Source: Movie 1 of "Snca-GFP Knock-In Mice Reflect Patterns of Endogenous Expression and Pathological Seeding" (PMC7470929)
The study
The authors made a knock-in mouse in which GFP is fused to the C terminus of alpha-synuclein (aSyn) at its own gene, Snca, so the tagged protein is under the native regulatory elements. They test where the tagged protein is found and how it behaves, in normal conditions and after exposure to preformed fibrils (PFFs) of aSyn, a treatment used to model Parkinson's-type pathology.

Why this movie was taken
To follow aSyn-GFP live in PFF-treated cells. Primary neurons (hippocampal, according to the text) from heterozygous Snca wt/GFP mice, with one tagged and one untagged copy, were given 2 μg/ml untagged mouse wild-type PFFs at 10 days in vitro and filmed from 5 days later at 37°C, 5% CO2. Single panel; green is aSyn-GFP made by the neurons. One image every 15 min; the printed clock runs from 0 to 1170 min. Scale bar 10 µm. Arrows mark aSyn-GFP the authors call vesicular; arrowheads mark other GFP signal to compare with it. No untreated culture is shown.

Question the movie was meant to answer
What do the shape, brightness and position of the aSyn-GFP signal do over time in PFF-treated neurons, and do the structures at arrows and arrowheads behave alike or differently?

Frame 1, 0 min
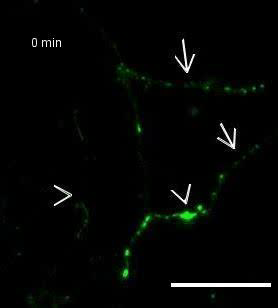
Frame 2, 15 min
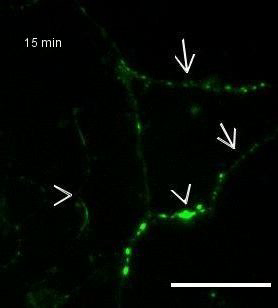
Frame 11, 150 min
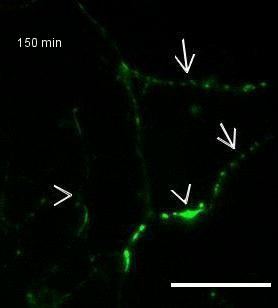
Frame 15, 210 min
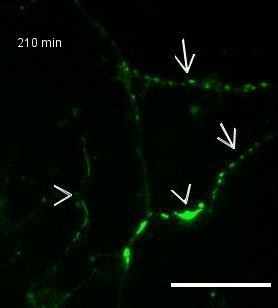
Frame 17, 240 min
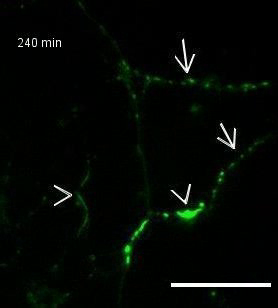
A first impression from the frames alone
Thread-like aSyn-GFP structures shuttle along an axon as intact, flexible units. Frames show: the second thread, a few micrometres long, shuttles by about 1.5 µm, jumps about 3 µm by 180 min, and meets the curved thread by 330 min. It retreats over 2 µm by 540 min and returns by 570-600 min. The curved thread slides about 2 µm by 285 min. Both stay slender and bend with the path. Inference: long, possibly filamentous aSyn assemblies are not anchored inclusions but behave as bidirectional cargo or are dragged by one. aSyn-coated tubules or mitochondria, or another carrier, would look the same. A fibrillar structure more mobile than the vesicular puncta would reverse the simple idea that deposits are static.

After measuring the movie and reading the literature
Synuclein threads slide along a neurite and meet
In one movie of fibril-treated neurons, two thin threads of fluorescent alpha-synuclein slide back and forth by micrometres along one curved path, touch, part and end up as a single shorter, brighter thread; the paper already says in one sentence that its serpentine structures have atypical motility.

What cannot be tested comes first: the movie has no organelle marker, z-stack, untreated partner or fast frames, so the identity of the threads and the cause of their motion are inferred. The count is two threads on one path in one movie.

The motion is real. A kymograph along the shared path shows both slender bodies sliding both ways. The upper one moves between 0 and 5 µm for nearly three hours, jumps 3.3 µm between 165 and 180 min, touches the lower one by 330 min, parts clearly at 510-555 min and returns by 600 min; the lower slides about 2 µm by 285 min and keeps moving to the end. Sampled field offsets stay near 1.5 px or less before frame 60, spots near the path have SD under 0.1 µm, and the threads move independently. The first reader's description stands.

Two phrases need narrowing. The threads are not plainly intact: the lower one reaches nearly 6 µm at 210 min with a piece apparently apart at 225 min, and after 600 min the pair becomes one body, span 4.7 to 2.8 µm and peak 80 to 138. Losing the upper thread alone should cut total signal to about 0.7; it is 1.10-1.15, with most references near 1. That favours overlap. Against it, the body does not widen (3.4 to 2.8 px), it later gains signal relative to a dimming field, and normalised signal is noisy. I put overlap at 55%, one event. Second, threads outrun puncta on the arrow-marked axons (rms step 1.2 against 0.05-0.24 µm, with a tracking gate that favours small steps), but at least two other bodies travel 3-4 µm.

Fig. 7D shows similar threads that resist Triton and carry phospho-synuclein in the same genotype; blots agree, and untreated neurons in Fig. 4D look punctate. Seeded filamentous aggregates are the likeliest identity, about 80%; coated organelles remain possible.

The core is in print: the source says the aggregates turn serpentine and show atypical motility compared with vesicles, citing this movie. It shows no measurement and, in what I read, no joining. Fixed-tissue papers describe coalescing or blending aggregates (PMC6924077; PMC12009960). An axonal-transport paper I searched for was not returned.

Verdict: observation confirmed, interpretation partly supported, in the source paper. What remains is one possible joining event; two-colour threads filmed every few seconds with a mitochondrial marker, then stained for phospho-synuclein, would settle it.

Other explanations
Mitochondria or ER/endosome tubules coated with aSyn-GFP: fit length, bending, shuttling, fusion and the end loop; against, Triton-resistant pSyn threads in Fig. 7D and no such threads in the untreated Fig. 4D field. No marker, so about 15%.
Stationary thread shown by focus change: against, both ends move together, threads move independently, nearby spots stay put; no z-stack, under 5%. A focus change could still explain part of the late brightening.
Stage or neurite movement: fixed spots and path argue against it; under 2%.
For the joining step only: upper thread lost or out of focus while the lower one gains signal, about 35%; the lower would need to gain about 1.6-fold while most references do not, but it does gain relative to the field later.
Two overlapping neurites, so no true contact: about 10% of the joining step, not excluded.

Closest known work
Nearest: PMC7470929 (source, opened): the same threads, motility stated; not measured, joining not mentioned in the passages read.
PMC6924077 (opened, passages): fixed slices after PFFs, short serpentine axonal aggregates appear to coalesce into longer ones by 5 days; similar idea, but fixed, and the filmed pair becomes shorter.
PMC12009960 (opened, passages): human neurons, pSyn-positive fragments elongate and 'blend together' over weeks (fixed staining); live transport only of labelled PFF puncta, about 1 µm/s.
PMC7456087 (opened, passages): in vivo, A53T SynGFP aggregates form first in axons; no shuttling in the passages seen.
PMC2868057 (opened, passages): Syn-GFP FRAP mobility without PFFs; no threads.
PMC9953613, PMC9496556 (opened, word search only): nothing matching.
A 2014 axonal transport paper on aSyn aggregates in axons was searched by title and not returned, so it is untested.
Left as new: measured, reversible sliding of two threads and one possible joining event on film.

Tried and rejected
Drift, repeated frames and fixed-spot jitter as the cause: too small. Stationary thread with focus change: does not fit the kymograph. 'Threads more mobile than puncta': holds against 14 of 14 tracks on arrow-marked axons, with a tracking gate that favours small steps, and fails for at least two other bodies. 'Intact units': rejected as worded. Proof of lasting joining: attempted with eight reference regions and width; signal balance favours it, width and late relative gain do not. Motor-driven cargo: not testable at 15 min.

